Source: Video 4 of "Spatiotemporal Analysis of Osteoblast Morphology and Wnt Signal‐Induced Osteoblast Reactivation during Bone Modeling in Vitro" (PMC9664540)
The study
The authors culture primary calvarial osteoblasts from newborn CAG-EGFP mice under differentiation conditions, in which they form collagen-rich bone nodules, and use live two-photon microscopy to follow cell shape, cell behaviour and matrix.

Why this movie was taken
It is the longer of two time-lapses used to describe how living osteoblasts behave over time; the text cites it without a drug treatment. The opening frame is a title card. The rest is a single 3D-rendered volume in a box with x, y, z axes. Green is presumably EGFP, carried by the osteoblasts; grey is presumably second harmonic generation, a label-free signal from collagen matrix. The printed clock (Acq. Time, h:min:s) ends at 74:29:42; long time-lapses in this study were taken every 30 to 60 min. The culture day and scale are not stated.

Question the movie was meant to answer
Over about three days, how do the osteoblasts behave, do they move or stay in place, and do they survive or die?

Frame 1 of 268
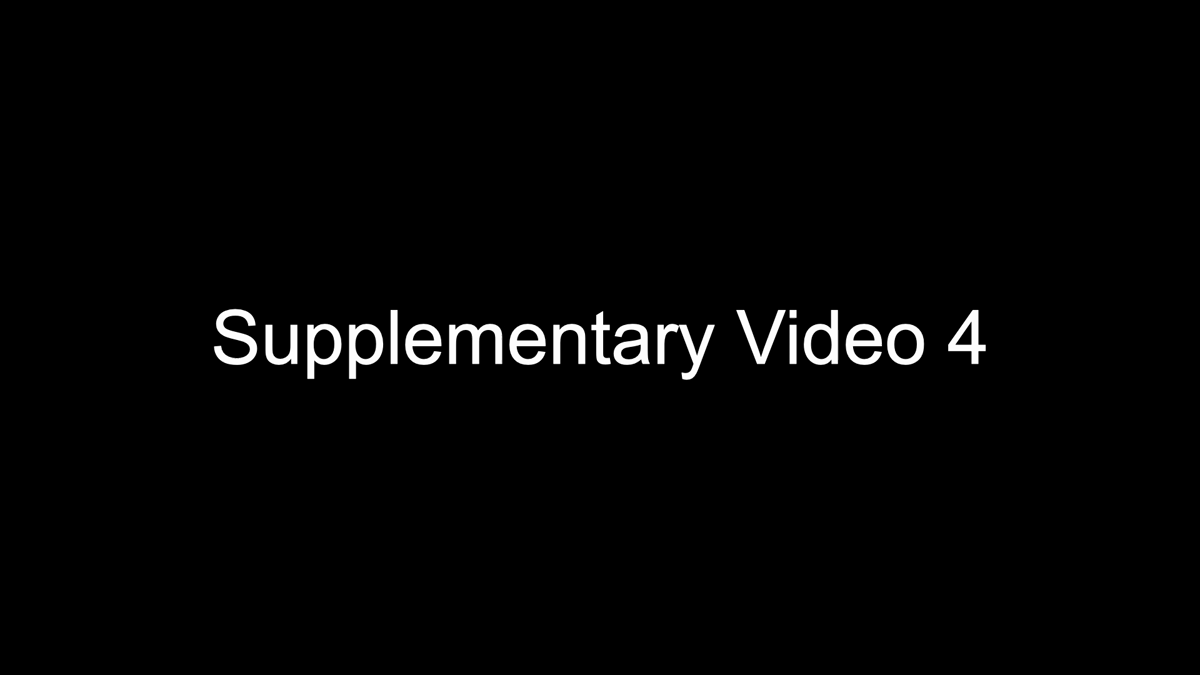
The system is a bone nodule built in a dish by primary osteoblasts from newborn mouse calvaria. Under differentiation conditions these cells pile into multilayered mounds and secrete type I collagen, which assembles into fibrils outside the cell and can later mineralise. Osteoblasts hold on to this matrix through integrins and to each other through cadherins and gap junctions. In bone, a given osteoblast typically has three fates: it becomes buried as an osteocyte, flattens into a quiescent lining cell, or dies by apoptosis.

EGFP, driven by the broadly active CAG promoter, should fill the cytoplasm and so report cell shape and position, but not differentiation stage. Loss of EGFP could mean membrane rupture and death, though departure from the volume or bleaching could look similar. Second harmonic signal presumably reports ordered fibrillar collagen, so newly secreted, unassembled collagen would go unseen.

Over about three days, the recording asks whether these cells migrate or keep their places in the matrix, and whether they survive. With 30 to 60 min sampling, slow crawling and death should be traceable, while fast protrusive movements would be missed.

This frame is only the title card, so the starting state of cells and collagen is not yet known.

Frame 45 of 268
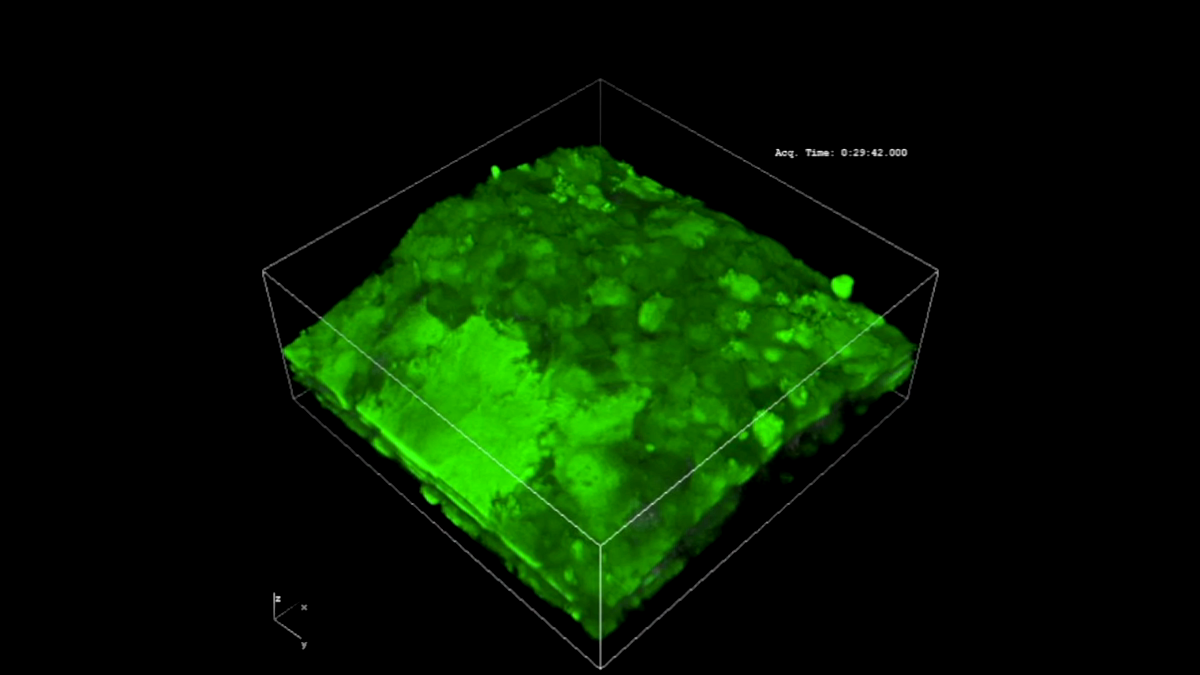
At about half an hour the nodule is already a thick, continuous tissue: osteoblasts cover its upper face almost without gaps, and thin cell layers lie stacked along its cut side. Collagen signal shows only as faint traces, mostly below these cells and near the edge, probably because the dense EGFP-filled layer hides it in this view; it need not mean that matrix is scarce.

The cells differ in shape. One very large, flat expanse, perhaps a single cell or a few fused in outline, spreads over its neighbours with a ragged, finely toothed margin, suggesting many small adhesions or retraction points. A nearby cell shows small dark spots within its nuclear region, probably nucleoli that exclude EGFP. Most others are smaller and polygonal, and their uneven EGFP may reflect expression or thickness.

A few compact, rounded cells and clusters of small bright beads sit on the surface. The beads could be apoptotic fragments, so some death may predate the recording, but blebs or debris remain possible. Movement cannot yet be judged.

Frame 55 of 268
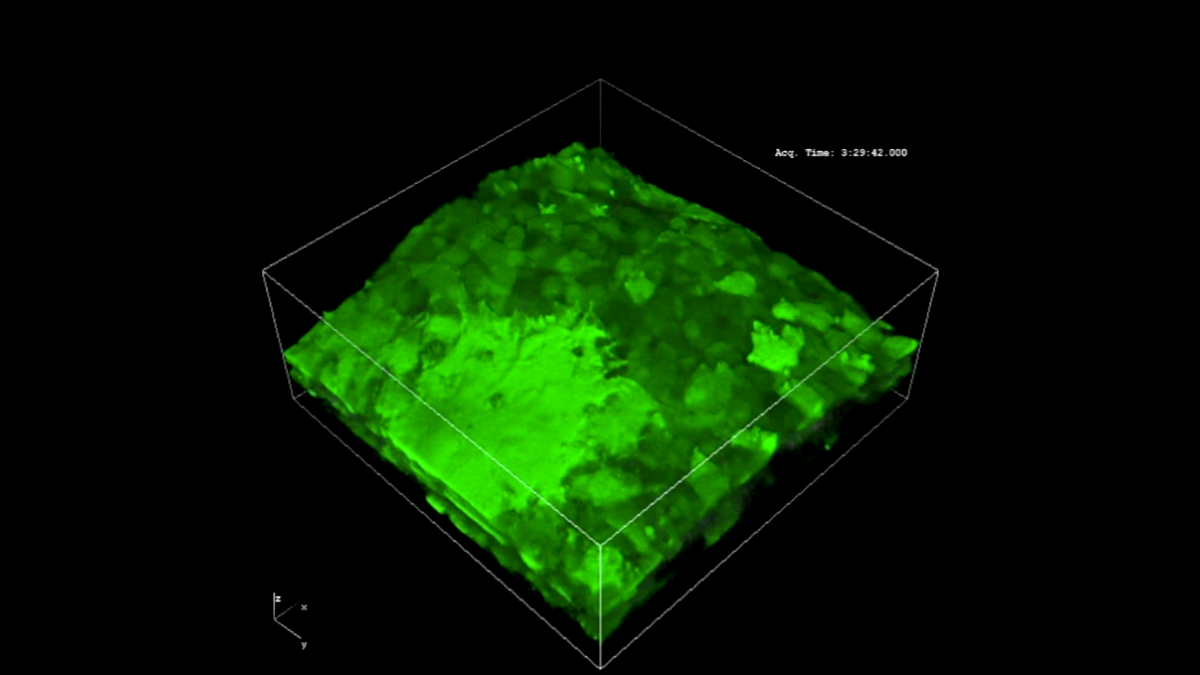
The surface osteoblasts are active, spreading and reshaping within hours, while the layers stacked along the cut side largely keep their arrangement. The large flat cell, or group of cells, extends over its neighbours, and its margin now bears finger-like projections. Actin-driven protrusion with new integrin adhesions probably drives this advance, though some fingers could be retraction fibres left where the edge pulled back.

Beside it, the cell with the nucleolus-like spots has lost its broad outline. By 2.5 h a narrow, branched cell occupies that area, with gaps exposing faint collagen signal; an hour later flat cells cover it again. With hourly sampling, I cannot tell whether one cell contracted and respread or neighbours replaced it. Farther along, a compact bright cell appears to spread into a spiky-edged one.

Most bead clusters and the rounded cell at the far edge disappear, and two rounded bodies beside the large cell appear only at 2.5 h. These may be loosely attached, dying or shed cells, but no death is followed directly.

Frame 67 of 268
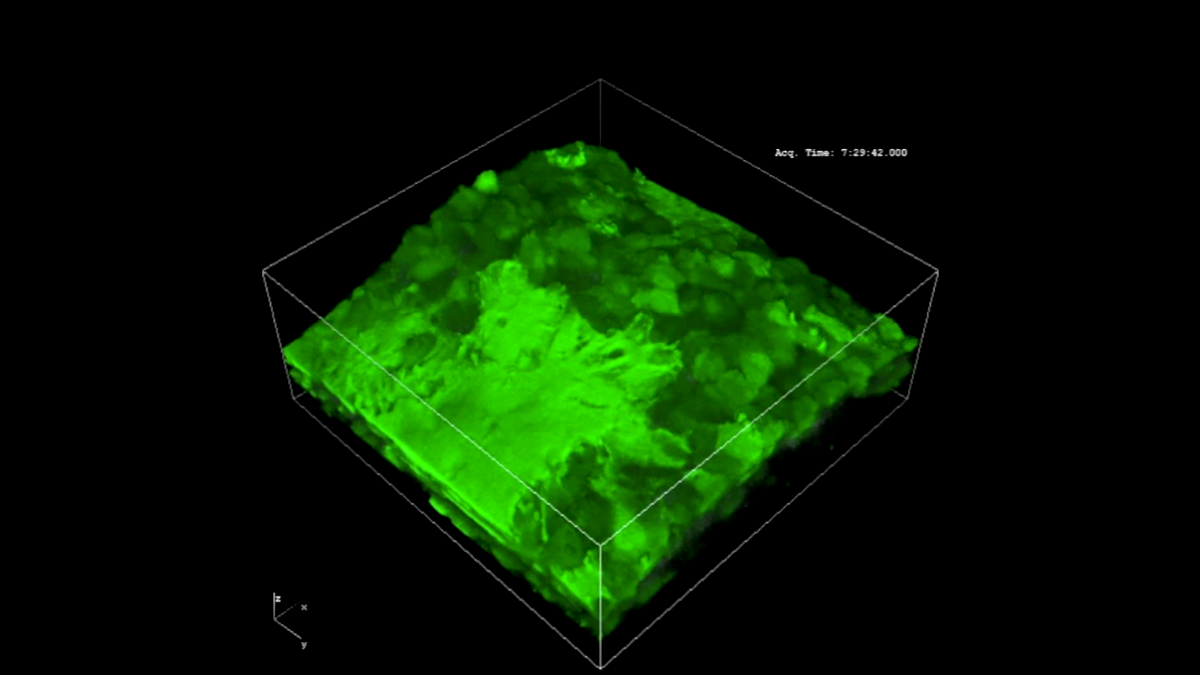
The large flat cell, or group of cells, is remodelling its margin in a directional way, advancing on one side while giving ground on another. By 4.5 h its front toward the nodule's summit has split into two lobes; over the next hours the notch fills, and by 7.5 h one broad lobe points upslope while a ridged fan reaches sideways. Meanwhile the margin nearest the front corner draws back from about 5.5 h, exposing rounded cells beneath and leaving thin strands, probably retraction fibres. This pattern fits actin-driven protrusion at one edge and actomyosin contraction with adhesion release at another. A separately outlined cell beside it at 4.5 h makes a group more likely than one giant cell.

The spiky cell farther along becomes compact by 6.5 h and is no longer recognisable an hour later; it may have moved, flattened or detached. No death is shown. The layers along the cut side largely hold their arrangement, so motility is clearest in the superficial cells, though deeper cells are partly hidden.

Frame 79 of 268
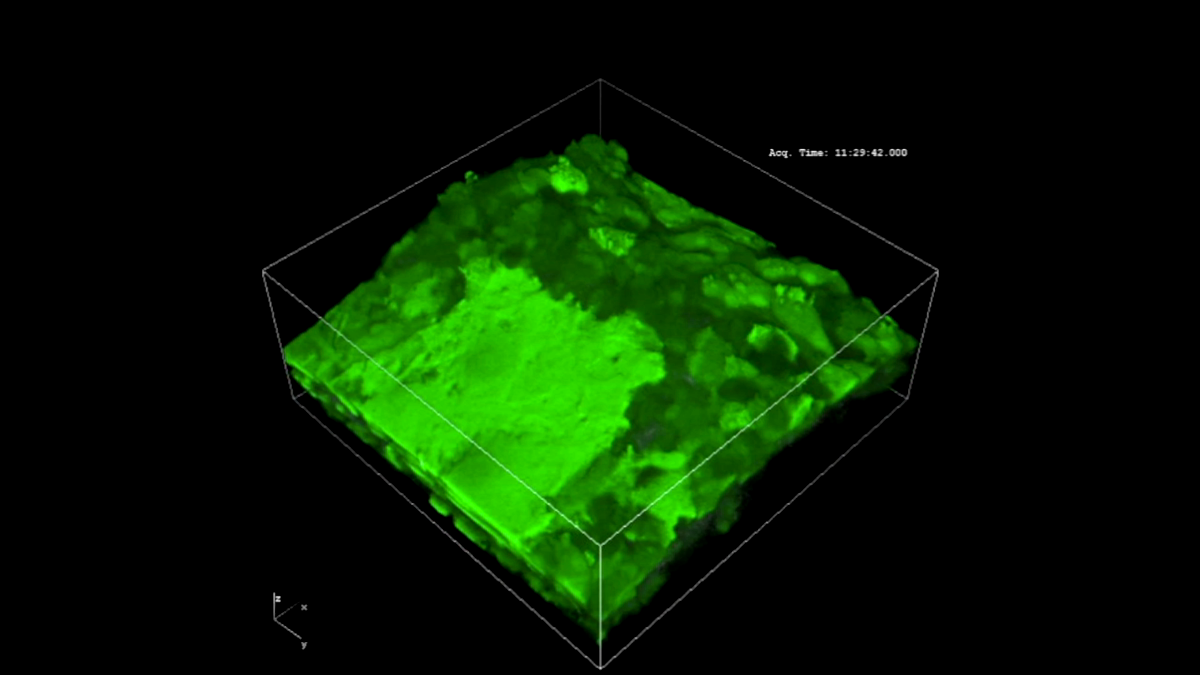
The large flat expanse consolidates from a ridged, lobed sheet into a broader one with a shorter-fingered margin. Its sideways fan carries parallel ridges at 8.5 h, probably folds or tension lines along actin bundles; these fade as the notch between the lobes fills by 11.5 h. The fan's tip ends slightly farther back, so the expanse is mainly filling in its outline, perhaps by lamellipodial spreading between adhesions, rather than migrating as a whole. The margin near the front corner also regains some of the ground it lost earlier.

Smaller superficial osteoblasts change faster. Beside the expanse, a projection gives way to a separately outlined elongated cell, then to branched shapes, though hourly sampling leaves its identity uncertain. Toward the far side, cells become spindle-shaped, and one bright profile ends as a crescent around a dark centre. Small collagen patches show through gaps between cells, which indicates exposure, not necessarily new deposition. Two beaded cells near the summit could be blebbing or ruffling; death is not established.

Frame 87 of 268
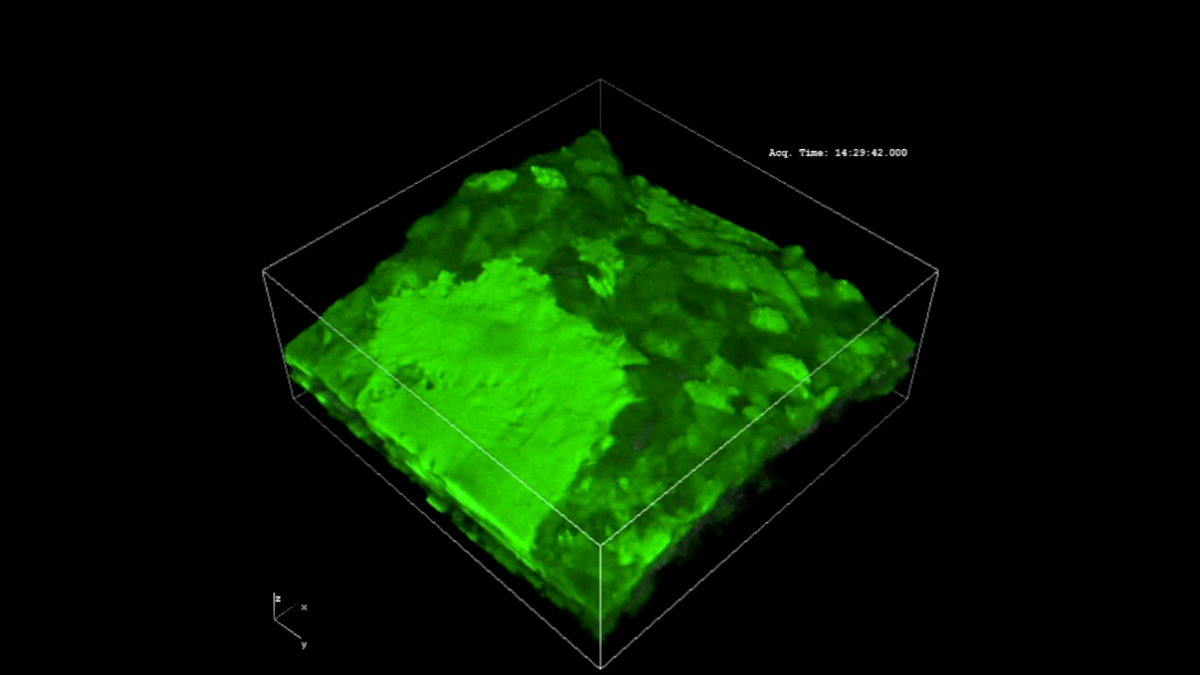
The large expanse now shifts bodily: its sideways fan gives ground while the opposite margin spreads over neighbouring cells, partly revising my view that it was only filling in its outline. Probably Rac-driven actin protrusion dominates on the advancing side, with actomyosin contraction and adhesion release on the other, where pointed tips remain, perhaps retraction fibres. A slit within the sheet at 12.5 h is gone an hour later, so either a gap closed or a fold relaxed.

Near the front corner, the branched profile gives way to broad, flat cells by 12.5 h, which by 14.5 h are replaced by small bright patches. Contraction, burial under neighbours or fragmentation could explain this.

Beside the place of the crescent-edged cell, a smooth, rounded body stands at 12.5 h, and at 13.5 h two compact bright cells lie near it, one a beaded oval and one with a ragged edge. The rounded cell could have become either of them, or divided into both; another bright cell already lay close by, so one hourly step cannot settle it. A beaded cell near the summit becomes ragged yet apparently persists, which fits ruffling better than rapid disintegration. The layers along the cut side largely stay put.

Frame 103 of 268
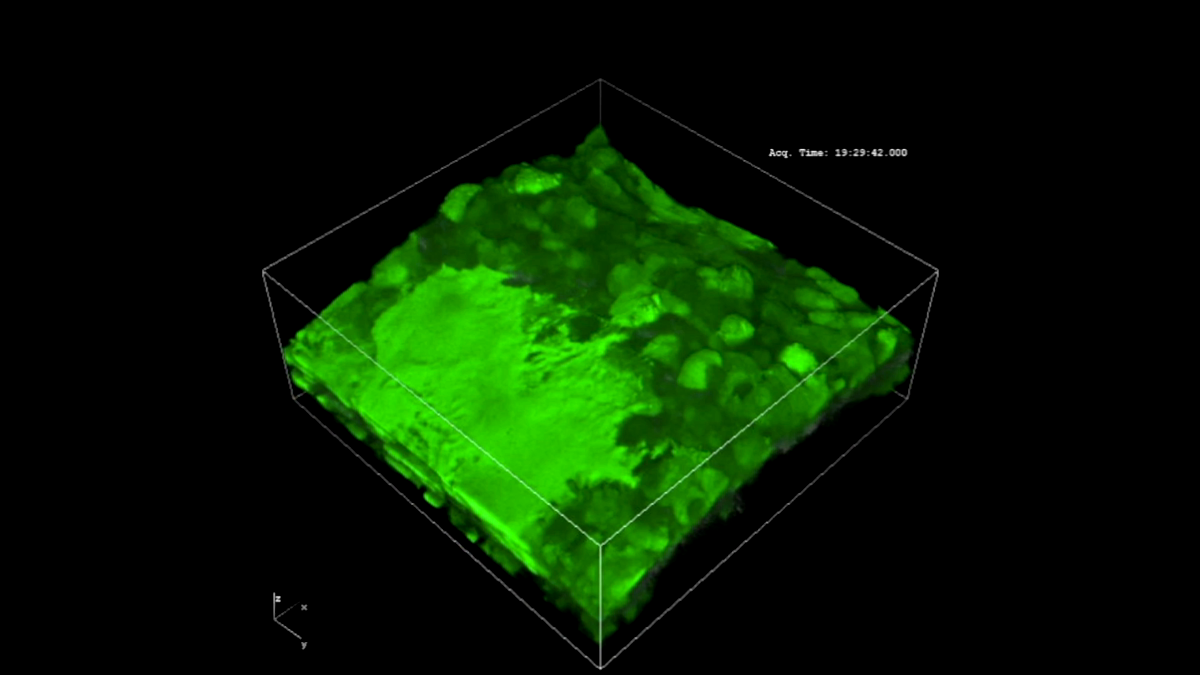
The large expanse reshapes its front again, sending a lobe toward the front corner while its upslope margin loosens. Thin, beaded strands lie ahead of the margin by 16.5 h, and the lobe occupies that area by 18.5 h. This order suits exploratory protrusions later filled by lamellipodium better than retraction fibres, though the strands could belong to another thin cell. Upslope, a notch opens at 16.5 h, and by 19.5 h that margin has frayed into parallel strands with darker cells visible between them, probably as contraction pulls against remaining adhesions.

Around it, many superficial osteoblasts become domed by 17.5–19.5 h, perhaps through weaker spreading or higher cortical tension. The beaded oval cell persists near its place, elongating then rounding; neither division nor fragmentation follows. The ragged cell upslope also persists for hours, favouring ruffling over death. Broad cells reappear near the front corner at 15.5 h, making fragmentation there less likely than I allowed. One crescent and one ring-like profile at 19.5 h remain unexplained.

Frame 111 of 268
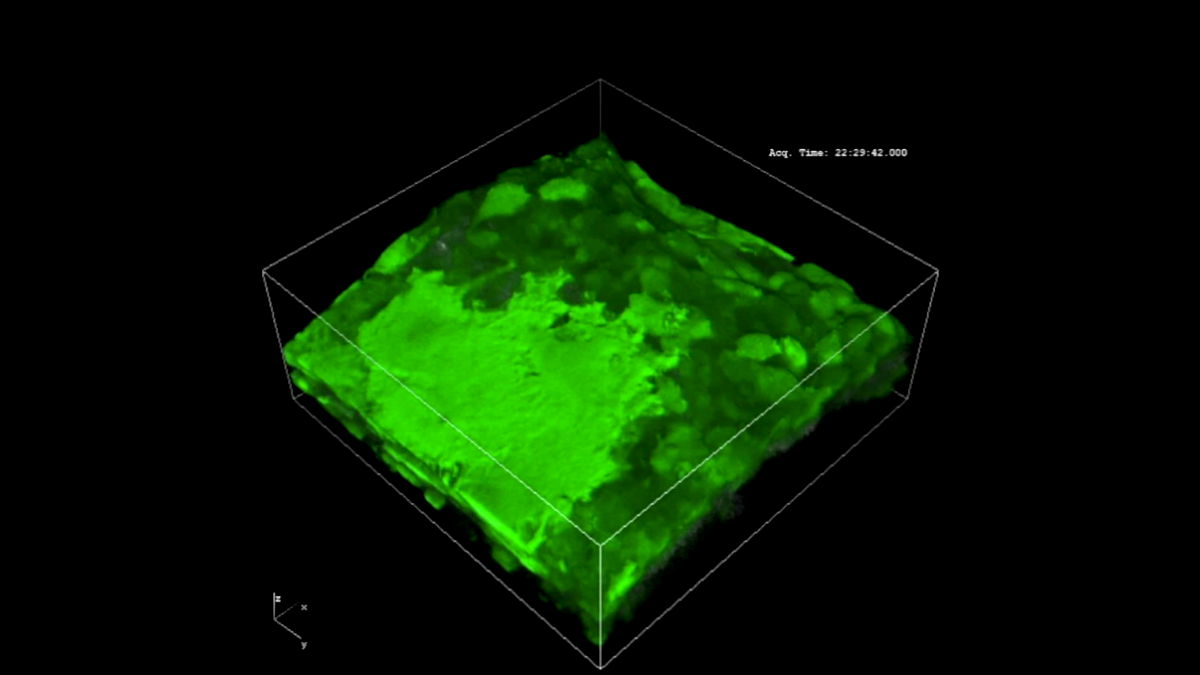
The large expanse reseals its frayed upslope margin while other edges give ground. The parallel strands become a lacy network by 20.5 h and a nearly continuous sheet by 21.5 h, with only a small slit left at 22.5 h. Lamellipodia probably spread between the strands, so the fraying I attributed to contraction was either quickly reversed or partly protrusive from the start.

The ragged bright cell beside this margin flattens and becomes continuous in outline with the expanse. This favours a cell group, though the sheet could instead have slid under or over it; fusion is not shown. Meanwhile the far upslope margin becomes notched, exposing small patches of collagen signal, and the lobe toward the front corner shortens.

Many domed superficial osteoblasts flatten by 22.5 h, including two near the summit that become broad and angular. Their doming was therefore probably a reversible loss of spreading rather than a step toward death. On the far flank, the place of one broad, ridged dome holds two smooth rounded cells pressed together at 20.5 h, which are no longer rounded an hour later. They could be fresh daughters of one division or two neighbours that rounded briefly. The crescent and ring-like profiles are no longer recognisable by 20.5 h, so their fate is unknown.

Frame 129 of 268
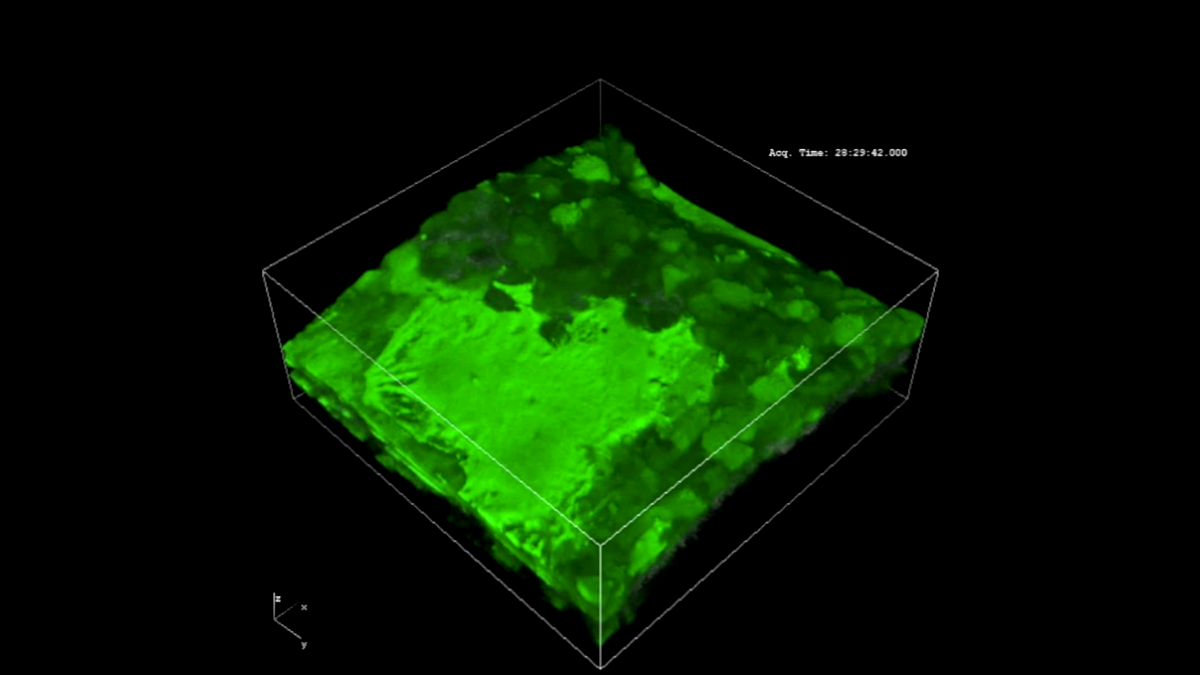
The large expanse now contracts along the cut side, reversing some of its earlier spread. Between 26.5 and 28.5 h its corner there draws into radiating ridges, and a darker surface appears where the sheet had been. Actomyosin tension pulling on remaining adhesions probably forms these ridges, though the sheet could also be folding.

The upslope margin opens into gaps and smooth-edged notches with faint collagen signal inside, suggesting local loss of cell cover. The ragged cell that had joined this margin is partly separated by a slit at 24.5 h, which favours contact between distinct cells over fusion. The collagen patch farther upslope also broadens; uncovering is likelier than rapid deposition.

Near the summit, one osteoblast probably divides. A broad cell draws itself into a perfectly smooth sphere at 24.5 h, and an hour later two compact cells touch side by side in its place; both lengthen by 26.5 h and remain close neighbours at 27.5 h. Rounding followed by pairing within an hour is what mitosis and cytokinesis would give, and both cells keep EGFP, so this was not a lethal rounding. No chromosomes are labelled, and an uncovered neighbour could mimic a second daughter. By 28.5 h only one ragged cell is plain there, so the other's fate is unknown.

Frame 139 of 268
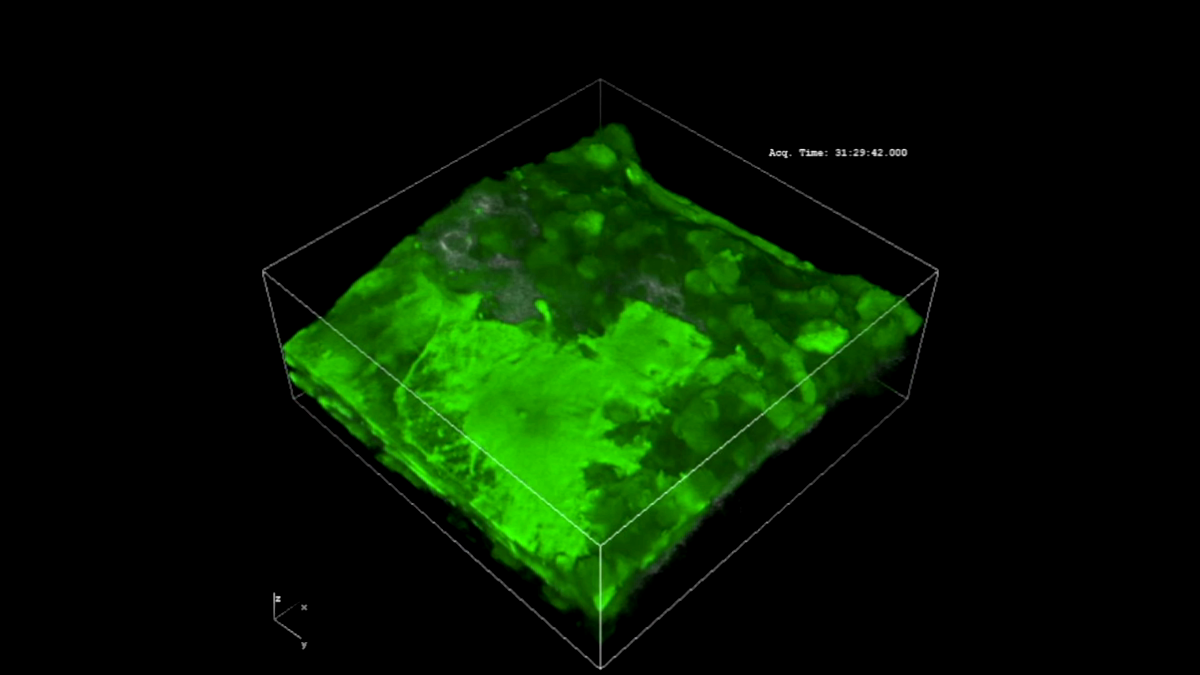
The large expanse pulls away from the upslope ground while reaching toward the front corner. Its two upslope notches open into a wider bay by 31.5 h, and the bright bridge beside them narrows over about two hours to a stalk with a knobbed tip. That order suggests a contracting edge still held by a late-releasing adhesion, probably drawn out by actomyosin tension. On the cut side, the thick sheet withdraws, but a thin rim and beaded lacework remain by 31.5 h. These could be retraction fibres and thinned cytoplasm, or renewed thin spreading over the ground it gave up. The margin facing the smaller cells breaks into deep fingers, while the front-corner part smooths and broadens.

In the bay and farther upslope, collagen signal becomes clearer, including a ring around a cell-sized dark centre that keeps its place from 29.5 h. It could be matrix around a lacuna-like space, probably revealed by retreating cells; an empty space or dead cell is not established. A compact cell on the far flank spreads by 29.5 h and persists.

